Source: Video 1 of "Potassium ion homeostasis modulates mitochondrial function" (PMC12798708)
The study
The authors built a two-colour fluorescent reporter of mitochondrial membrane potential in Saccharomyces cerevisiae, followed it in single mother cells as they aged in a microfluidic device (the Yeast Lifespan Machine), and used it to screen gene deletions.

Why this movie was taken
It is an example of the reporter in one wild-type mother cell kept in the device, at 30°C. Left panel: bright-field. Right panel: composite of epifluorescence channels. Green is preCOX4-mNeonGreen, whose import into mitochondria depends on membrane potential and which carries a degron so that it is degraded if left in the cytosol. Magenta is Tim50-mCherry, an inner-membrane protein used as a potential-insensitive marker of mitochondrial mass. Overlap appears white. Only time points with fluorescence are shown, stated as every 2 h (the printed clock averages about 2.5 h per frame over 14 frames, from 0.6 to 33.1 h). Elapsed hours and number of divisions are printed. Scale bar 10 µm.

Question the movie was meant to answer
How do the two reporter signals behave, in brightness, distribution and relative to each other, over the life of a mother cell?

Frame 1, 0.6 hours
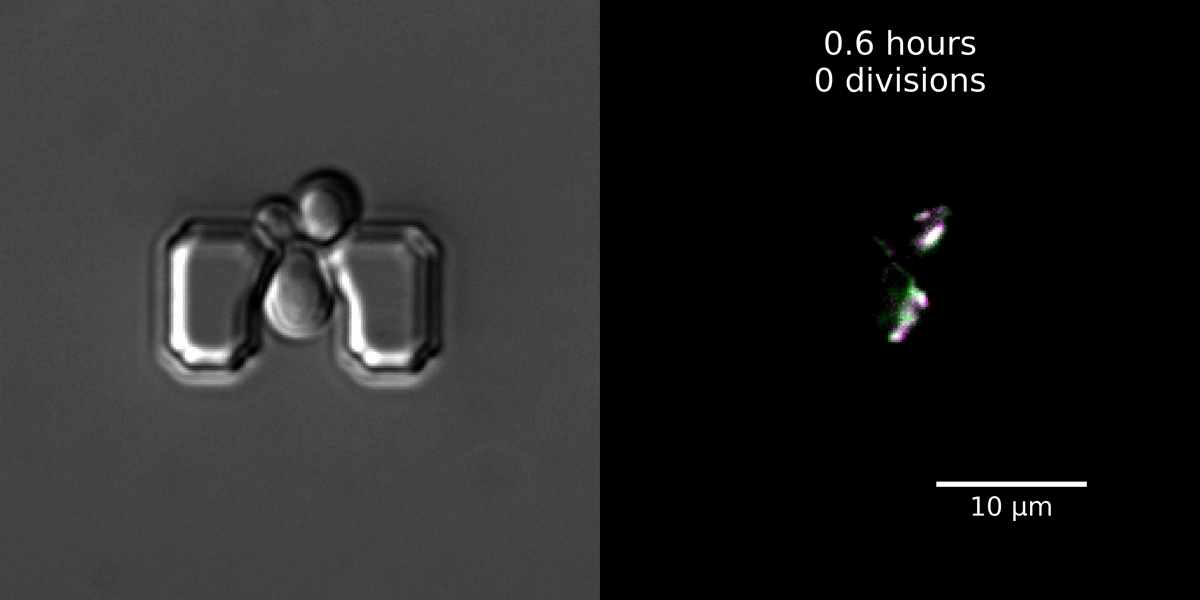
A single budding yeast mother sits between two posts that hold it while medium flows past, so that it can be followed through successive divisions as daughters are removed. At each division it must pass some of its mitochondria to the bud and keep enough for itself. Those mitochondria maintain a voltage across the inner membrane by respiratory proton pumping, or, when respiration fails, partly by ATP hydrolysis and ADP/ATP exchange. That voltage pulls positively charged presequences such as preCOX4 through the TIM23 import machinery, to which Tim50 belongs. preCOX4-mNeonGreen therefore reports import driven by potential, while its degron clears molecules left in the cytosol; Tim50-mCherry reports how much mitochondrion is present. The experiment asks whether the two stay matched as the mother ages.

At the start, the printed count is zero divisions, and the mother is small, ovoid and smooth. Its mitochondria carry both markers, overlapping strongly in a tract along one side of the cell, so they are polarized enough to import. Fainter, mNeonGreen-rich signal beside it is probably thinner or out-of-focus tubules. A thin strand runs through the trap's opening toward the smaller attached cell, probably a bud inheriting mitochondria. The larger neighbour, perhaps an earlier relative, has its own mitochondria carrying both markers.

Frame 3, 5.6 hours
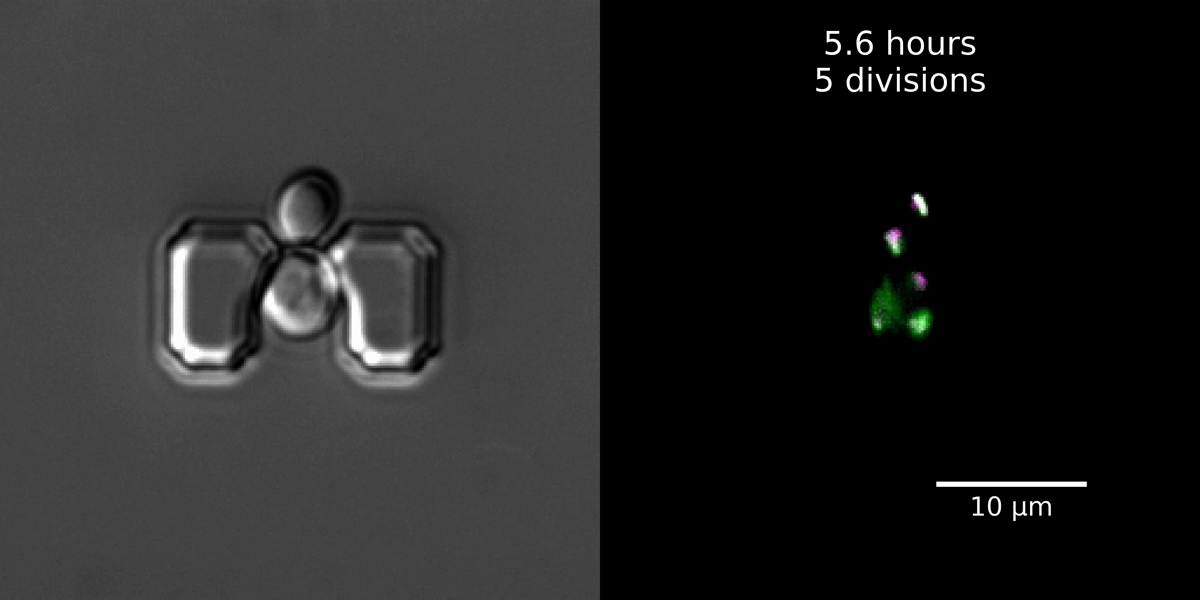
The mother is dividing quickly, with five divisions in the five hours since the first view, about one an hour, so she is supplying mitochondria to daughters while rebuilding her own. She has become rounder and somewhat broader. The small cell at the opening is gone, and the cell now there, probably her latest bud or daughter, holds two compact mitochondrial clumps in which the markers largely overlap, so it has import-competent mitochondria.

Inside the mother, the continuous tract has given way to separate clumps near the cell edge, and their marker balance differs: one near the opening is Tim50-rich, another at the far end mNeonGreen-rich. Potential or import history may therefore vary between mitochondria, although one focal plane exaggerates separation and mismatch. A broad mNeonGreen haze with little Tim50 also fills one side. My earlier reading of such signal as tubules is less secure: precursor made faster than it is imported or degraded could also contribute.

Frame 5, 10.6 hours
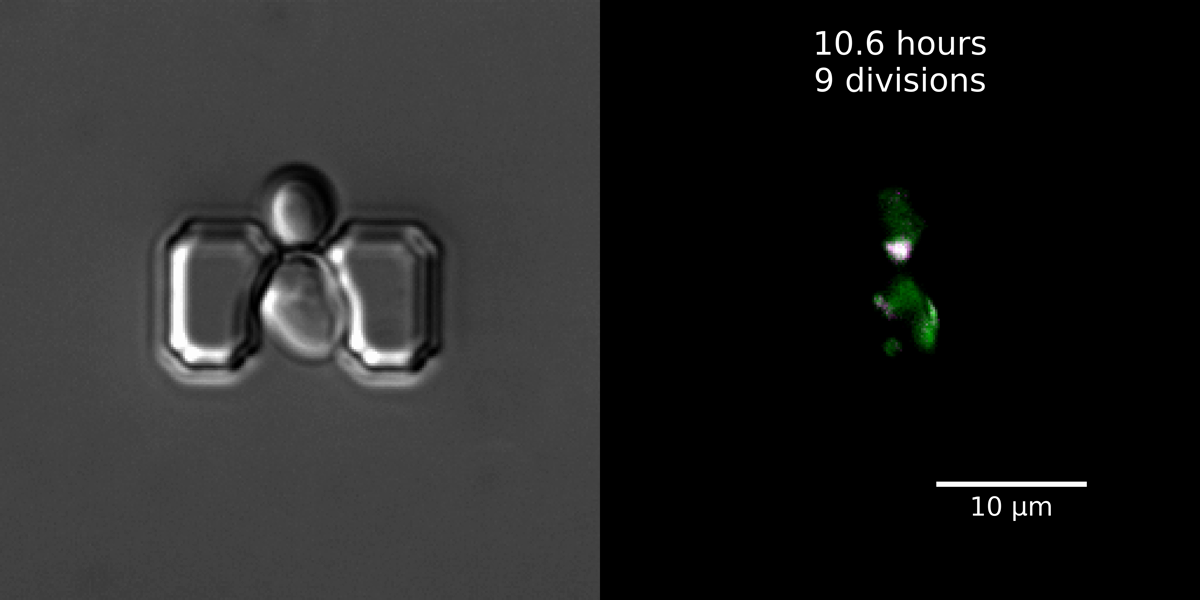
The mother has completed four more divisions in five hours, but unevenly: only one by 8.1 hours, then three in the next 2.5 hours, so she passed through a slow stretch and is back at her faster pace. She has grown larger and longer away from the opening. Her mNeonGreen haze now curves around a dark area, probably the vacuole. Its persistence with little Tim50 favours a cytosolic pool of precursor escaping import or degradation over the tubules I first suggested. The attached bud or daughter shows a fainter haze too, so the pool is not clearly an ageing defect.

The brightest mitochondrial clump, carrying both markers, lies at the junction between the two cells. It may be mitochondria being drawn along actin into the bud, although this view cannot settle which cell holds it. The mother's body shows only weak Tim50 patches and an mNeonGreen-rich streak along one edge. A strong double-labelled clump occupied her far end midway through the interval, so mitochondria probably moved, were inherited or left focus; this does not establish a lasting loss of mass or potential.

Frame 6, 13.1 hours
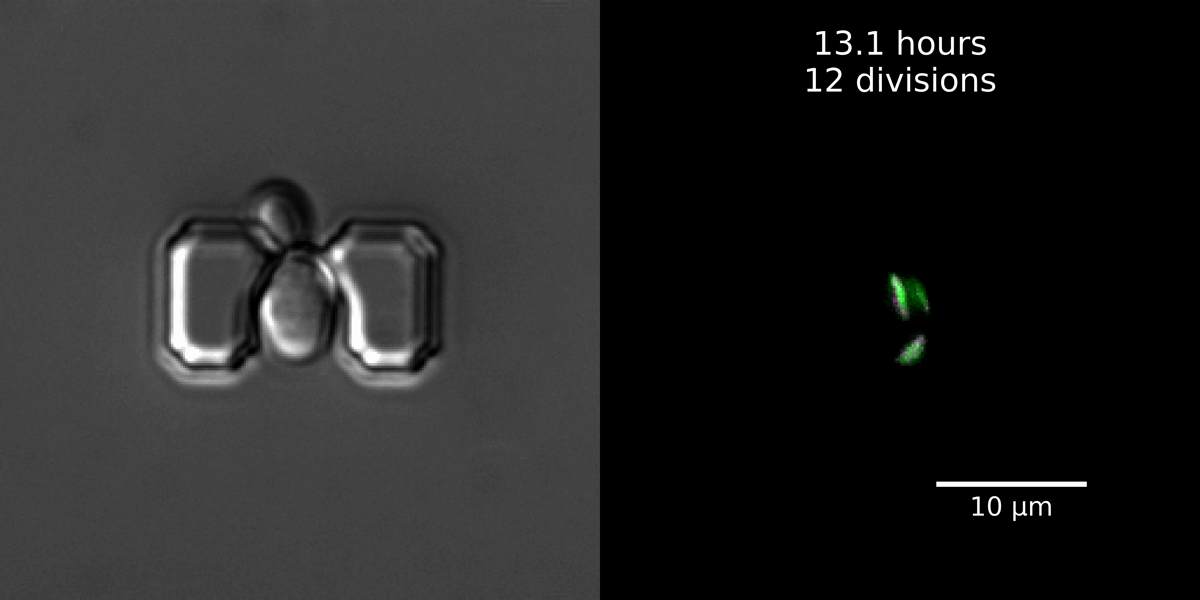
The mother is still cycling briskly and retains import-competent, probably polarized mitochondria. She has added three divisions in 2.5 hours, about 50 minutes each, the same as in the interval before, so the slow stretch before 8.1 hours was not the start of a sustained decline. She has turned upright in the trap without clearly growing.

Her mitochondria now form short, elongated pieces: one runs through the half of the cell nearer the opening and one lies against the far edge. Both carry both markers, so these have Tim50-bearing membrane and have imported preCOX4. A fainter strand beside the first is mNeonGreen-rich, leaving the marker balance uneven.

The broad mNeonGreen haze has largely gone. If it was cytosolic precursor, import or degron-driven turnover has probably caught up, making it a fluctuating pool rather than a progressive ageing defect; a focus change could also contribute. The smaller bud or daughter now at the opening shows no detectable signal from either marker. Its mitochondria are probably out of focus or too dim, since buds normally inherit them early, so failed inheritance cannot be concluded.

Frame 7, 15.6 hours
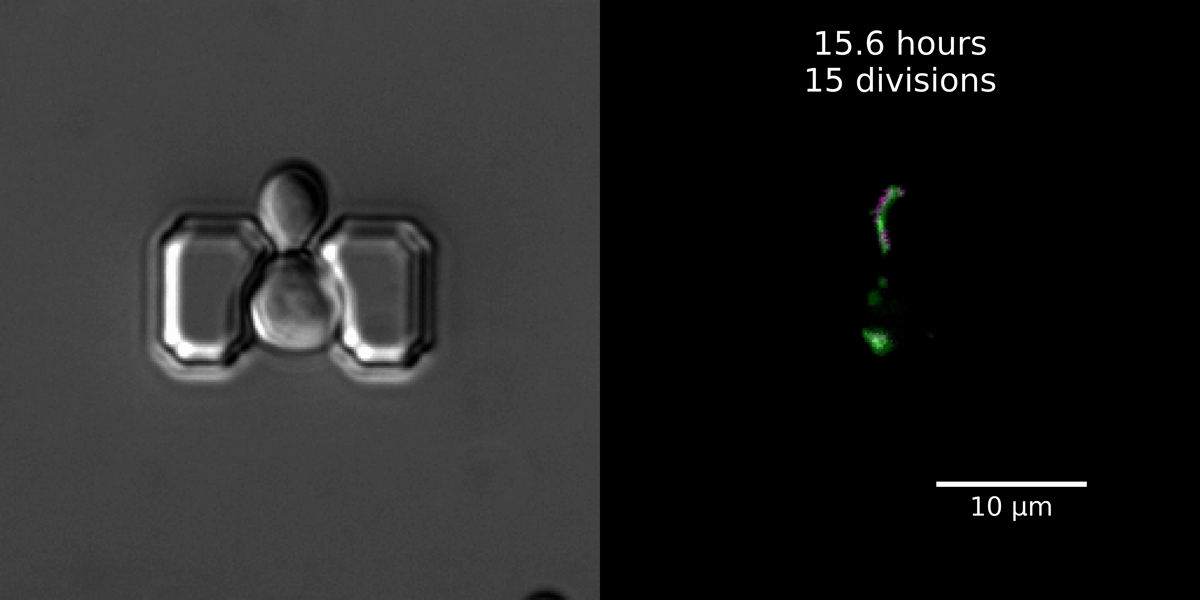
The mother is now sharing mitochondria with a large bud or new daughter while keeping some at her own far end. A long tubule carrying both markers runs through the smaller cell to its junction with her, so this generation has clearly received import-competent mitochondria. That weakens any suspicion of failed inheritance from the unlabelled bud last time. Actin and the myosin Myo2 probably pulled the tubule in.

About three quarters of the visible Tim50 and half of the mNeonGreen now lie in the smaller cell, and both signals in the mother are well below their level 2.5 hours ago. Because Tim50 fell with mNeonGreen, inheritance or mitochondria out of focus explains her dimming better than lost potential.

Her brightest clump sits opposite the opening, mNeonGreen-rich with some Tim50 overlap; only faint mNeonGreen patches lie nearer the neck. In other work, Mfb1 anchors higher-functioning mitochondria at the mother's tip (PMC4742906), which could explain this reserve. Tim50 is relatively stronger along the tubule than in her clump, but movement between channel exposures or focus could alter that balance, so it does not show lower potential in the daughter.

She is broader and rounder, and three more divisions in 2.5 hours show no slowing.

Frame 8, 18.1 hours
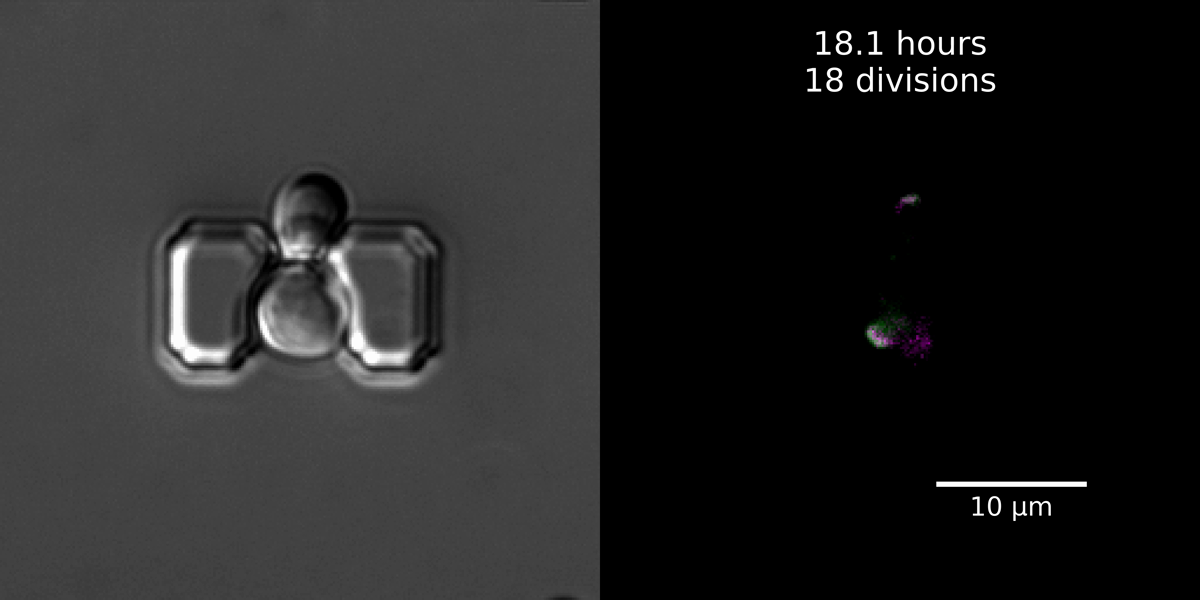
The mother's mitochondria have begun to lose imported reporter relative to their membrane. At 15.6 hours her displayed mNeonGreen clearly outweighed Tim50; now Tim50 outweighs mNeonGreen, because far more Tim50 is in view while mNeonGreen has fallen further. A pure focus loss would dim both, so reduced import is now likelier, probably through lower potential, though reduced reporter synthesis would look the same.

The change is uneven at the end opposite the neck. One compact clump carries both markers, so it has imported precursor. Beside it, a diffuse patch shows Tim50 with little mNeonGreen. It may be mitochondria with reduced potential, whose older imported reporter has been diluted or turned over, or mCherry persisting in the vacuole after mitochondrial turnover, since mCherry resists vacuolar degradation. A faint mNeonGreen haze nearby may again be cytosolic precursor.

The bud or daughter at the opening, probably a new one after three further divisions, holds a short double-labelled piece in its outer half, so some import-competent mitochondria have been inherited; its marker balance is shifted toward Tim50 as well. The mother's size and pace, about 50 minutes per division, are little changed, so the decline has not visibly slowed her cycle.

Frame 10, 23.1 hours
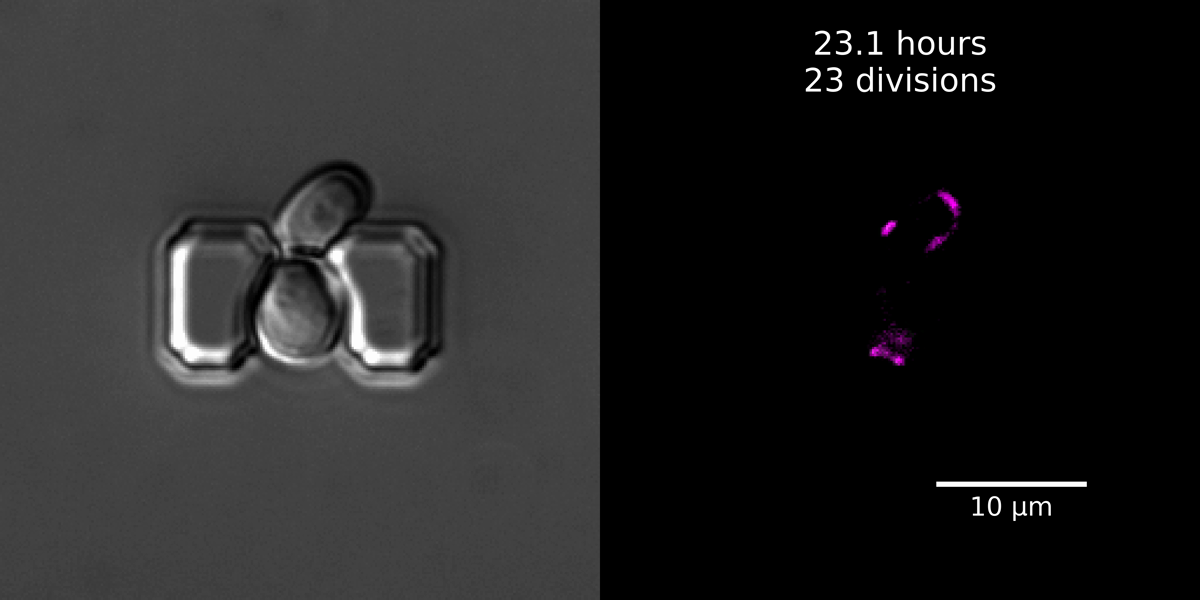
The mother's mitochondria have probably lost much of their membrane potential while keeping their mass. By 20.6 hours, Tim50 formed a bright crescent at her far end, about twice the signal of 18.1 hours, with only a remnant of mNeonGreen; now Tim50 remains there with almost no mNeonGreen. No cytosolic haze replaces it, as expected if unimported precursor is degraded. Imported reporter was probably diluted by growth and inheritance or turned over; reduced reporter synthesis remains possible.

Her elongated bud or daughter carries Tim50-rich pieces along its edge. The one nearest the neck on one side keeps a faint trace of mNeonGreen and the others show essentially none. It has inherited mitochondria, but has not visibly restored import. A fall continuing over three time points and seen in both cells makes focus or channel timing a weaker explanation, and the sharp, peripheral shapes favour real mitochondria over vacuolar mCherry, although the mother's diffuse Tim50 signal remains ambiguous.

Three divisions before 20.6 hours and two since hint at slowing, after most of the mNeonGreen was lost. Continued division suggests some potential remains, since essential mitochondrial import, including Tim50's own, needs it.

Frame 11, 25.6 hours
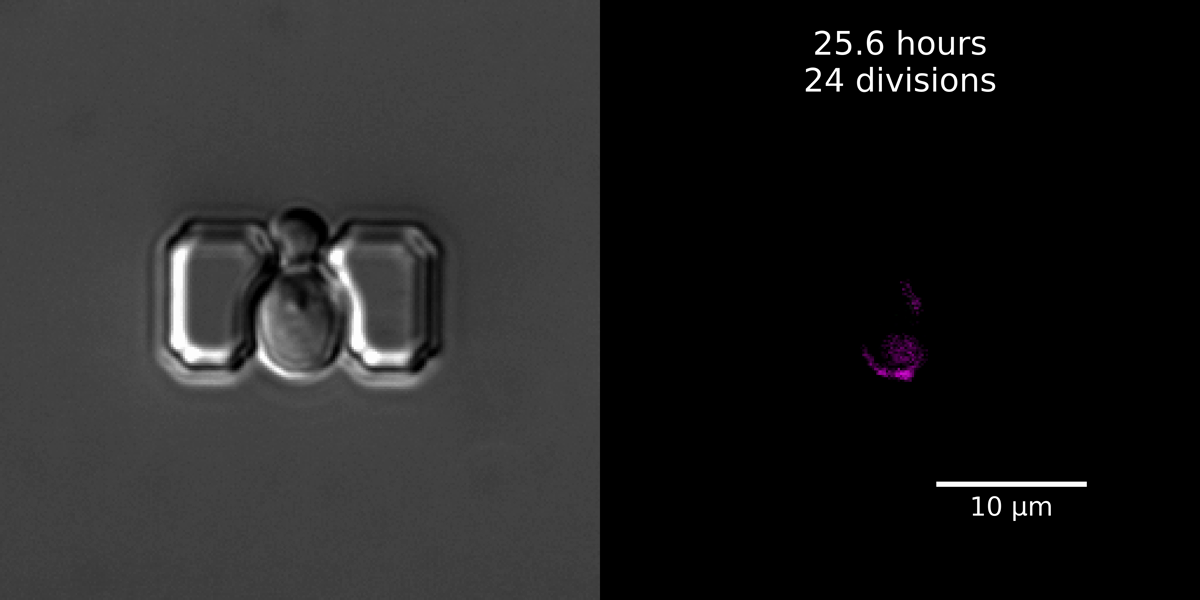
The mother's cycle has now clearly slowed: she completed only one division in 2.5 hours, against about three per interval until 20.6 hours, strengthening the hint in my last note. She keeps growing meanwhile, from about 7.0 to 7.7 µm long, so growth continues while division lags. The last trace of mNeonGreen is gone while Tim50 persists, so the import defect looks sustained. Because most mNeonGreen was lost first, falling potential could be contributing: in other yeast work, lowered potential itself delays the G1-to-S transition (PMC10494934), and mitochondrial dysfunction can impair iron–sulfur clusters that DNA enzymes require. The order alone does not prove cause, and nuclear ageing could slow her too: in other yeast mothers, an abrupt slowdown coincides with accumulation of ribosomal DNA circles (PMC9444243).

Her Tim50 forms a crescent against the far edge, probably tethered mitochondria, around a diffuse rounded patch. That patch could be mCherry in the vacuole after mitochondrial turnover, or swollen or out-of-focus mitochondria, so it is not a clean measure of mass. A faint strand reaches toward the neck.

The elongated daughter has gone, and a small round bud or daughter shows neither marker. Its mitochondria may be too dim or out of focus, so failed inheritance is not established.

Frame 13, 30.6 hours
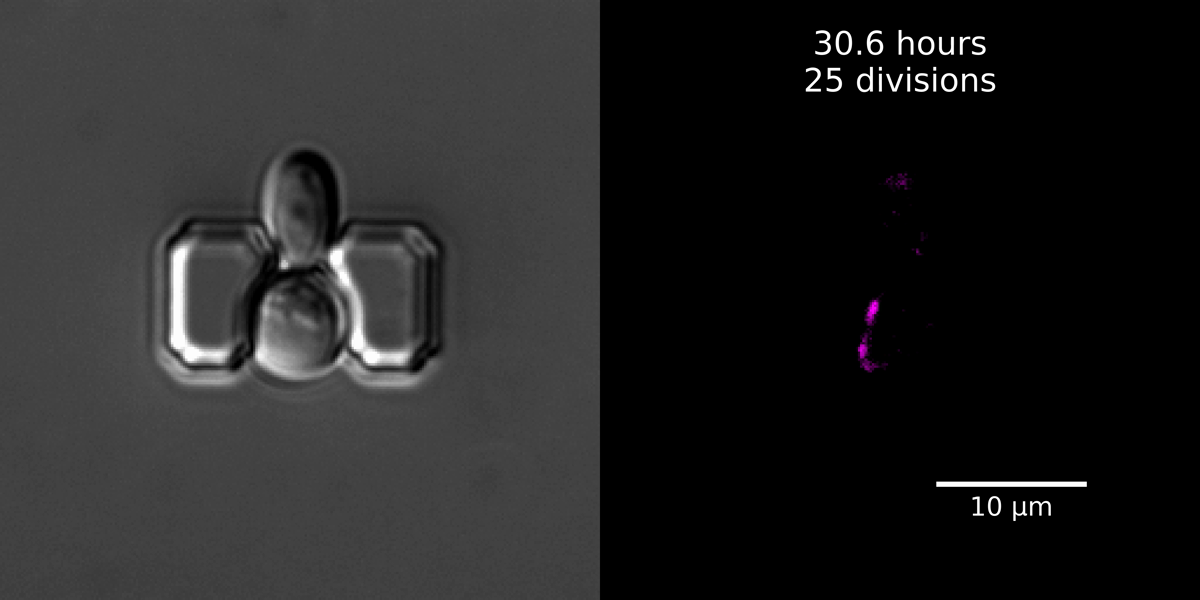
The mother is now cycling very slowly, with just one division in five hours, but she is still growing. By 28.1 hours that division was complete and no bud was visible; within the next 2.5 hours she made an elongated bud almost her own length, with no further division counted. Bud growth therefore continues, and the delay probably includes a pause before budding and perhaps a late one. Elongated buds arise when polarized growth persists, as in a G2/M delay; in other ageing studies, long daughters also accompany one nuclear ageing route.

mNeonGreen remains undetectable, while Tim50 forms a bright strand along the mother's edge, so mitochondria persist without visible import. Because Tim50 was dim at 28.1 hours, its return probably reflects movement or focus more than renewed mass. The diffuse patch has gone, weakening my suggestion of stable vacuolar mCherry. The bud has only faint Tim50 at its tip and edge: some mitochondria probably entered, but most visible signal stays with the mother.

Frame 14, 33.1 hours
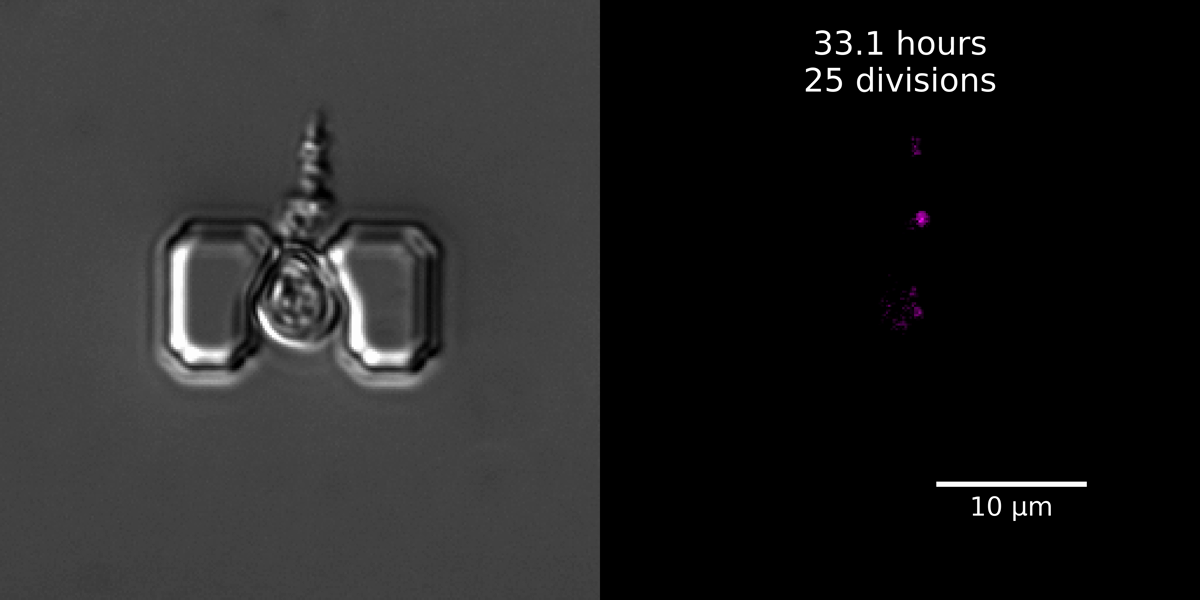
The mother has died within these 2.5 hours with her last cell cycle apparently unfinished: the count stays at 25, so the elongated bud was never recorded as separating. She has shrunk and turned coarsely granular, with her contents drawn in from the wall, as expected when the plasma membrane fails and turgor is lost. The smooth bud is gone; a crumpled remnant at the neck trails a thin, beaded strand away from the trap. This is probably collapsed bud or leaked cytoplasm drawn out by flow, suggesting that the bud or neck ruptured.

Tim50 has broken up into a faint scatter in the mother, one bright spot at the neck remnant and a trace in the strand. It now marks mitochondrial debris rather than functional mass. mNeonGreen stays undetectable. It had mostly gone by 20.6 hours and almost entirely by 23.1, so import loss preceded death by ten hours or more and came before the clear division slowdown. That order fits mitochondrial failure contributing to ageing, but one cell cannot show that it caused death.

